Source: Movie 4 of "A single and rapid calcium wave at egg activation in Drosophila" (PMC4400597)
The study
The authors image intracellular calcium in mature (stage 14) Drosophila oocytes, dissected from the ovary and activated outside the body with a hypotonic activation buffer, and test genetic, physical and drug treatments.

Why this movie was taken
It tests whether the actin cytoskeleton matters for calcium behaviour at activation. A single, otherwise wild-type oocyte is in activation buffer containing 10 µg/ml cytochalasin-D, which disrupts actin. Its germline expresses myristoylated GCaMP5, a calcium sensor at the inner face of the plasma membrane (grey, brighter when calcium rises). Yolk granules and dorsal appendages can autofluoresce. One fluorescence panel; each frame is a maximum projection of a confocal stack of about 41.5 µm, collected over 30 s; playback is 300 times normal speed. No clock or scale bar is visible in the frames seen. Which end is anterior is not labelled.

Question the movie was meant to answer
With actin disrupted, does the calcium signal change after activation buffer, and if so where, when and how far?

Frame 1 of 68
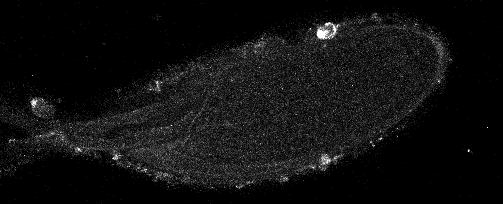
This is a mature stage 14 Drosophila oocyte, a single large cell arrested in metaphase of meiosis I, packed with yolk and enclosed by vitelline membrane and chorion. The tapered end, with faint folds running into extensions that look like dorsal appendages, is probably anterior, making the rounded end posterior.

Drosophila eggs activate without sperm. In other work, swelling and pressure during ovulation, mimicked here by hypotonic buffer, let calcium in through mechanosensitive channels. A transient wave, usually starting at a pole, then crosses the egg, aided by IP3-dependent release from internal stores, and accompanies the resumption of meiosis and changes in maternal protein and mRNA regulation. Cortical actin could tune membrane tension, hold channels and stores in place, or support propagation. Cytochalasin-D, which blocks filament growth at barbed ends, tests that dependence.

At this moment the oocyte shows no obvious calcium rise: the membrane-tethered GCaMP5 is dim over the whole cell, with no bright domain or front at either end. The slightly brighter rim around the rounded end could be sensor at the cortex seen edge-on or eggshell autofluorescence, so one frame cannot make it a local calcium signal. The bright spots along the surface are probably adhering follicle-cell remnants. This is the baseline for later comparison.

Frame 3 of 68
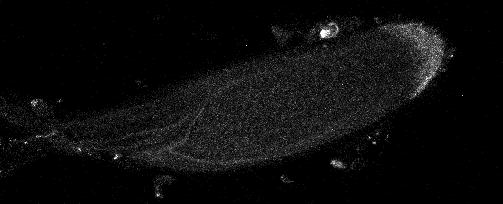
The oocyte has started a calcium rise at its rounded, probably posterior, pole. One stack earlier this pole was still at baseline, so the rise appeared within about one stack (30 s). GCaMP5 now brightens in a broad crescent over the pole, reaching farther along one flank than the other, while the rest of the cell stays dim. The faint rim seen at the start was therefore mostly baseline.

Disrupting actin has not blocked initiation: calcium is probably entering through mechanosensitive channels at the pole, though store release could contribute and this sensor cannot separate the two. The oocyte's outline also draws in from debris that stays nearly in place, so the cell has shifted, changed shape or moved in focus. That alone would not explain brightening confined to one pole, and it is not evidence of swelling. Whether the crescent becomes a travelling wave, the step where actin may matter, is still open.

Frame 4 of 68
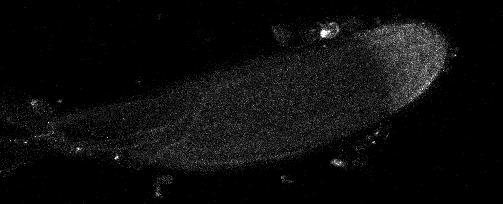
The calcium rise is now spreading away from the probable posterior pole, so it has begun to travel. In about one stack (30 s), the GCaMP5 crescent has become a broad cap over roughly the last fifth of the oocyte. Its boundary has moved toward the tapered end, still leading along one flank. Most of the new signal lies across the face of the cap, where the membrane facing the objective has probably joined the response, and the polar membrane stays raised behind the front.

If this egg is about half a millimetre long, the front is moving on the order of 1–2 µm/s. A fairly distinct edge with little fading behind it suggests that calcium is being renewed locally, probably by further entry, store release or both. Over so short a distance, diffusion could also contribute.

Cytochalasin-D has therefore not prevented early spread. Most of the oocyte is still near baseline, so whether the wave can cross the whole egg and later recover is undecided.

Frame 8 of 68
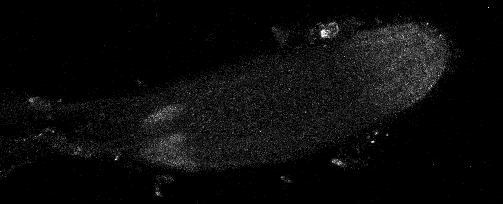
The oocyte's posterior wave has stalled and begun to recede, while a separate calcium rise has started near the probable anterior end. The posterior front lost speed as it went, from about 1 µm/s to about 0.5 µm/s over the next minute, and reached about 30% of the cell. It then held for one stack, its edge blurred and drew back slightly, and GCaMP5 dimmed across the cap, so removal by pumps, stores and buffering probably now outpaces calcium supply.

Two anterior patches, barely hinted at two stacks earlier, brightened together within the next stack (30 s) and then spread. They may be separate foci, or one domain shadowed by overlying appendage or eggshell. The middle of the cell showed no rise, so the posterior front did not visibly reach them along the imaged surface. Independent channel opening is more likely. The anterior folds faded just beforehand, so swelling or altered membrane tension could be the trigger, but the whole cell and the debris dimmed too, so a focus shift or bleaching may be what hid them.

Initiation survives cytochalasin-D, but propagation looks weak: in the study's untreated movies the posterior wave does not stop this early. One treated egg keeps the link to actin tentative.

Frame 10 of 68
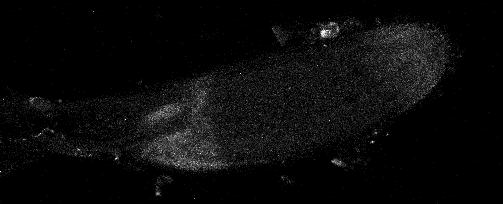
The anterior calcium rise has become a second travelling wave, heading toward the posterior as the first continues to fade. Over about a minute, its GCaMP5 edge moves roughly a tenth of the oocyte's length, or about 0.8 µm/s if the egg is about half a millimetre long. That is slower than the first wave's opening step but within the range it covered while slowing, so a similar process of entry plus local release probably drives both.

The front now reaches from one flank nearly to the other, bending around fixed dark strips between the patches. This favours one continuous domain, seen between and beyond the appendage bases that probably shadow it, over separate foci.

At the posterior pole, calcium keeps falling gradually, with a diffuse remnant and no renewed advance. The middle remains near baseline, so the two responses have not met. This egg can therefore still launch and spread calcium waves under cytochalasin-D; what may be weakened is sustaining them over distance, which this second wave will test.

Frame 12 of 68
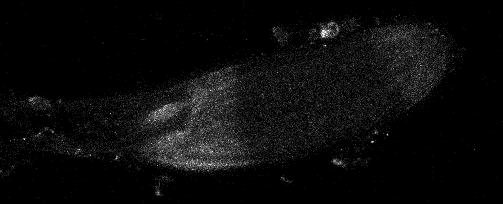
The oocyte is still driving its anterior calcium wave toward the posterior, without clear slowing. The GCaMP5 front advances by similar steps in both stacks, a bit under a tenth of the cell's length in about a minute, or roughly 0.7 µm/s for a half-millimetre egg. It now spans both flanks as a nearly straight band. Calcium diffusing from a fixed source should slow with distance, so this pace modestly favours renewal at the front by channel entry, store release or both.

Behind the front, the membrane between and beside the appendage bases stays bright, so supply there still matches or exceeds removal. The fine nested lines along one flank are probably cortex cut at successive focal planes, not calcium ripples.

The posterior remnant dims a little more, and the middle stays near baseline. The second wave now covers about a third of the egg, roughly where the first stalled, so whether cytochalasin-D limits range should soon become clearer.

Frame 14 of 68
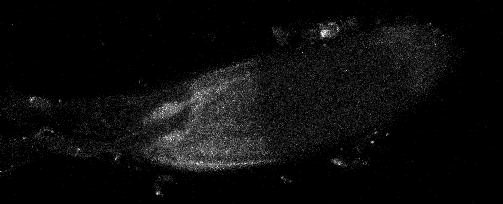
The oocyte's anterior calcium wave is still travelling and now covers nearly two-fifths of the cell, somewhat beyond where the first wave stalled. Cytochalasin-D therefore does not impose a fixed limit of about a third. Over about a minute, the GCaMP5 front gains roughly 6–7% of the egg's length, about 0.5–0.6 µm/s if the egg is half a millimetre long. That may be slight slowing, but the edge is too noisy to be sure. Unlike the first wave before its retreat, this one keeps a fairly distinct edge and a bright membrane behind it, so calcium supply probably still balances removal.

A brighter streak has become clearer from an appendage base toward the front. It is probably cortex seen edge-on, at a bend or focal-plane boundary, revealed as calcium rises there; locally stronger calcium is also possible.

The posterior pole fades further while the middle stays near baseline, so the wave still has unresponsive membrane ahead.

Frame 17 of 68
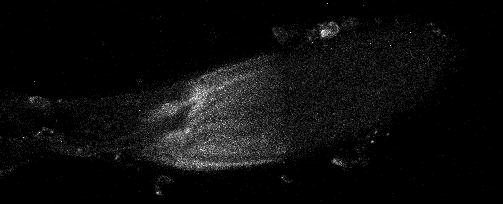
The oocyte's anterior calcium wave is still moving toward the posterior but losing speed, while calcium has started to fall where it began. Over about 90 s the GCaMP5 front gains roughly 6–7% of the egg's length, or about 0.4 µm/s for a half-millimetre egg, and now covers nearly half the cell. Its edge is also becoming softer, as the first wave's did before stalling, so supply at the front is probably weakening relative to removal.

The membrane patches between the appendage bases dim, suggesting that clearance there now exceeds entry and release. Just posterior to them, the signal strengthens where the streak meets the appendage base, perhaps through added calcium or a local change in the cortex's shape or focal plane.

The posterior cap has returned to its resting level about six and a half to seven minutes after its rise began, so this oocyte can clear calcium under cytochalasin-D. Whether the second wave crosses that recovered membrane remains open.

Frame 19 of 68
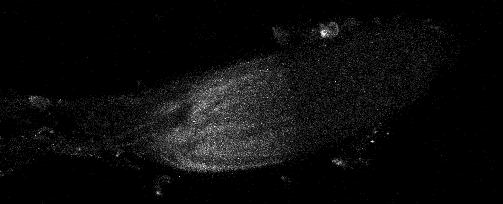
The oocyte's anterior calcium wave has nearly stalled around the middle of the cell, and calcium supply there is probably now close to balanced, or exceeded, by removal. Over about a minute the GCaMP5 front gains only about 2–3% of the egg's length, perhaps 0.2–0.3 µm/s for a half-millimetre egg, and its soft edge makes even that uncertain. The first wave blurred in the same way before retreating.

Behind the front, the membrane near the appendage bases dims further, and the streak and its bright junction, still strong one stack ago, spread out and fade. The edge-on cortex along the flank also loses sharpness, while the broad face of the domain keeps much of its signal. Falling calcium probably combines with a small change in cortical shape or focus, making a lasting calcium hotspot at the junction less likely.

The posterior half stays near baseline. Under cytochalasin-D the second wave travelled farther than the first, but its spread also appears to be failing.

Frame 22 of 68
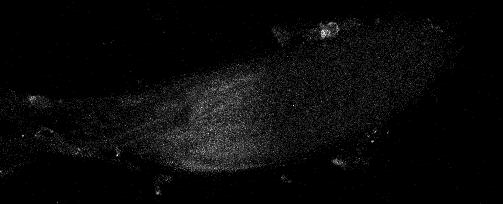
The oocyte's second calcium wave has stopped near the middle of the cell and is now collapsing, so removal by pumps, stores and buffering probably exceeds entry and release across the whole domain. The GCaMP5 front slips back only a few percent of the egg's length over roughly the first minute while the signal behind it weakens. Its blurred edge then pulls back by about another 5% toward the anterior in a single stack. This is probably calcium falling below detection at the weakly supplied margin, not a wave running in reverse.

The fall is most complete where the wave began: the patches between the appendage bases keep only about a third of their peak rise, while the membrane just posterior to them keeps about two-thirds as a diffuse glow. Nearby debris stays sharp and similarly bright, so focus loss or reduced illumination is an unlikely cause.

The posterior half stays at baseline. Under cytochalasin-D, this egg has started two waves from opposite ends, and neither has crossed it, whereas the responses in the study's untreated movies fill the whole oocyte. Failed propagation, not failed initiation, now fits best. Other work describes similar partly propagated waves after IP3-receptor knockdown (PMC7252351), so weak store release is one possible cause, though this movie does not test it.

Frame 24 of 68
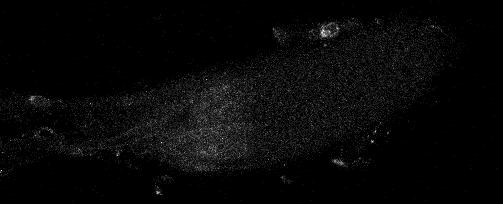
The oocyte is clearing calcium from its second domain, with no sign of renewed entry or release. Over about a minute GCaMP5 dims across the whole patch, including the curved cortex along both flanks, leaving a weak glow in the middle of the anterior half. Its posterior margin seems to draw back a few percent of the egg's length, but is now hard to separate from baseline. Because the signal fades largely in place and does not spread into the posterior half, pumping out, store uptake and buffering probably dominate over lateral diffusion, with channels closed or inactivated. The unchanged posterior baseline argues against bleaching.

This domain keeps roughly a third of its peak rise about eight and a half minutes after it began, so it is clearing somewhat more slowly than the first, which was back at rest within about seven. Recovery thus works at both ends under cytochalasin-D. Calcium deep in the cytoplasm is not reported by this membrane sensor. Whether a third rise follows is open.

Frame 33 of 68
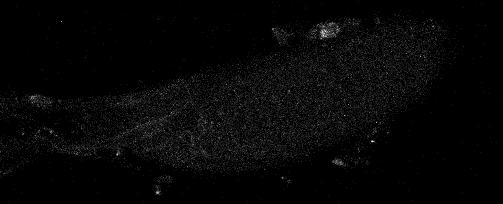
The oocyte has finished clearing its second calcium rise and returned to rest. The weak anterior GCaMP5 glow is much reduced after about 30 s and indistinguishable from the resting cell by about 60 s, roughly nine and a half minutes after this domain began. For the next three and a half minutes the membrane stays dim from end to end, so pumps and stores probably hold calcium low while entry and release channels are closed, inactivated or no longer stimulated. Slow leak or calcium deep in the cytoplasm would escape this sensor.

Faint lines beside the appendage bases stand out now that the membrane around them is dim, so they are probably folds or eggshell edges rather than calcium. They run along a different path from the folds that faded before the second wave, and the earlier edge across the anterior end does not come back. They therefore do not show that the early change in the anterior cortex was reversed, and its part in triggering the second wave stays open.

Under cytochalasin-D, this egg has so far produced two partial waves with full recovery, leaving the middle-to-posterior stretch between them without a visible rise. Whether it is refractory or could fire again is unknown.

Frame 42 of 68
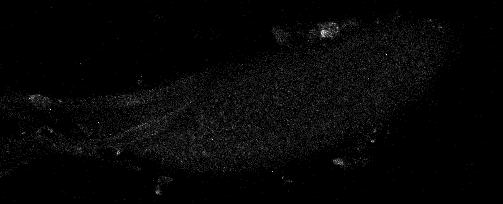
The oocyte stays at rest for another four and a half minutes, with no third calcium rise. GCaMP5 remains evenly dim from pole to pole, and the small differences between stacks are no larger than noise. The faint lines beside the appendage bases persist without brightening of the membrane around them, which supports reading them as folds or eggshell edges.

The quiet period now lasts about seven to eight minutes, well beyond the two to three minutes that separated the onsets of the two waves, so this egg does not look like a regular oscillator. It is presumably still in hypotonic buffer, so the bath alone does not keep calcium high. Membrane tension may have settled as swelling equilibrated, or channels and release sites may have become inactivated; the movie cannot separate these. The stretch that never visibly responded also stays silent, so cytochalasin-D-treated cortex shows no delayed completion of either wave so far.

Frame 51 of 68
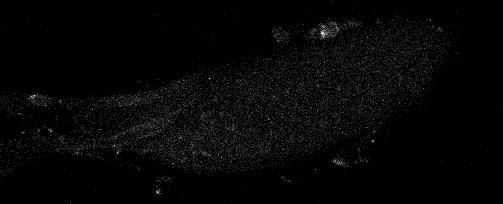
The oocyte stays at resting calcium for another four and a half minutes, with no third rise at either pole or in the middle. GCaMP5 remains dim over the membrane. Faint granules, clearest in the anterior third, sit in the same places stack after stack, so they are probably fixed structures such as autofluorescent yolk granules or cortical deposits rather than bursts of local release. The sharper single flashes mostly do not recur and look like detector noise, though events much shorter than a 30 s stack could be missed.

The quiet period is now over twelve minutes, longer than both waves together took to rise and clear. That makes a brief refractory pause less likely and a lasting loss of drive or excitability more likely. An untreated egg in the same study likewise shows one response and no oscillation over 90 minutes, so this silence is not itself a cytochalasin-D effect. The informative abnormality remains the two partial waves. The sensor also cannot tell whether this egg completed meiosis or other activation steps.

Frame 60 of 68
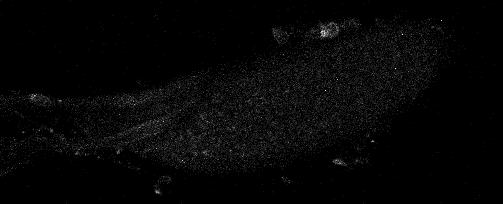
The oocyte remains at resting calcium for another four and a half minutes, extending the quiet period to about seventeen minutes. GCaMP5 stays dim over both former wave domains and the stretch between them, and the faint anterior granules keep their places without brightening, as fixed structures would.

The oocyte's outline and the faint lines near the appendage bases also hold steady, so there is no sign of continued swelling or rupture. A leaking membrane would probably let calcium flood in and keep the sensor bright. The collapse of both waves therefore looks like active clearance by a largely intact cell rather than cell death, with pumps presumably still offsetting any slow leak. Resting calcium evidently does not need normal actin turnover over this period, assuming cytochalasin-D remains effective. This silence cannot show whether entry channels have closed, release sites are inactivated or the stimulus has simply ended.

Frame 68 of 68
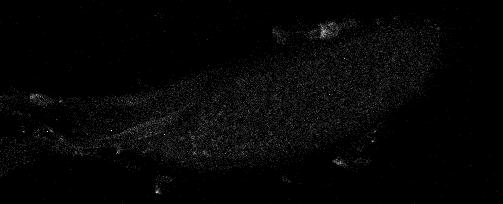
The oocyte ends the recording at resting calcium, after another four minutes with no third rise and about twenty-one minutes of quiet in all. GCaMP5 stays dim over both former wave domains and the stretch between them. In the last stack the rounded end seems to draw in slightly and the line beside the appendage base sharpens, with debris nearly in place. The membrane does not brighten with this, so it is probably a small shape or focus change, and one stack cannot establish more.

Over the whole movie, this cytochalasin-D-treated egg started calcium rises at both ends, spread each partway, cleared them and stayed quiet without visibly filling the gap. Untreated eggs in the same study also start at the posterior pole, and two of the three add a later anterior rise, but their responses fill the cell. Actin is therefore probably not essential for initiation or clearance, but may help sustain propagation, for instance through membrane tension or the spacing of channels and stores. One treated egg, without a solvent control or an actin readout, cannot prove that, and resumption of meiosis is not visible here.

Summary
The mature Drosophila oocyte converts swelling and pressure into a calcium signal. In other work, Trpm-mediated entry starts it and IP3-dependent release helps it spread (PMC7252351). Here, with actin disrupted, membrane GCaMP5 was at baseline at 0 min and rose at the posterior pole by about 1 min. Assuming a half-millimetre egg, that wave slowed from about 1.4 to 0.5 µm/s, covered about 30% of the cell by 2.5 min, then stalled and returned to rest by 7.5–8 min. A separate rise began at the anterior end at about 3 min. It advanced toward the posterior at about 0.8 µm/s, slowed steadily to about 0.4 µm/s by 8 min, and stalled at mid-cell at about 9 min, while calcium was already falling where it began. It cleared by about 12.5 min, presumably through pumps, store uptake and buffering. The oocyte then stayed quiet until the recording ended at about 33.5 min.

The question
Yes: calcium changes despite cytochalasin-D, but incompletely. Frame 3 shows the posterior rise and frame 4 its early spread; frame 7 shows the anterior rise appearing and frame 8 the posterior wave receding. Frames 10–17 show the second wave travelling, frame 19 its near-stall at mid-cell, and frames 22–24 its collapse; rest follows from frame 26. The two domains never met, leaving a middle-to-posterior stretch without a visible response. In the three untreated movies of the study the response fills the cell: in one a single posterior wave crosses in about 7 min, and in the others posterior and anterior fronts merge. So normal actin is probably dispensable for initiation and clearance and needed for full propagation, but one treated egg without a solvent control or an actin readout cannot prove this.

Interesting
First, firing from both ends is not peculiar to actin loss, because two untreated eggs do it too. What differs is that their fronts meet. Confidence is good for these eggs; score initiation sites and final coverage in many treated and solvent-control eggs.

Second, a slow front alone does not explain the failure. In one untreated egg the front also slowed to about 0.3–0.4 µm/s midway, yet the membrane behind stayed bright and it went on to cross. In the treated egg the posterior pole stayed above half its peak for only about 3.5 min, against 6–8.6 min in the untreated eggs, and the second domain faded from its origin. Supply behind the front may fail, much as IP3-receptor knockdown gives partial waves (PMC7252351). The pattern is clear, the cause uncertain; block channels or reduce IP3 receptor mid-wave, and test whether local calcium uncaging restarts spread in the silent gap.

Third, the oocyte's outline drew in from nearby debris as the first rise began, and untreated eggs show a similar change around the start of their response. It is therefore probably not an actin effect; it may mark buffer reaching a flattened egg, or refocusing. Track membrane and eggshell markers in three dimensions with the moment of buffer arrival recorded.

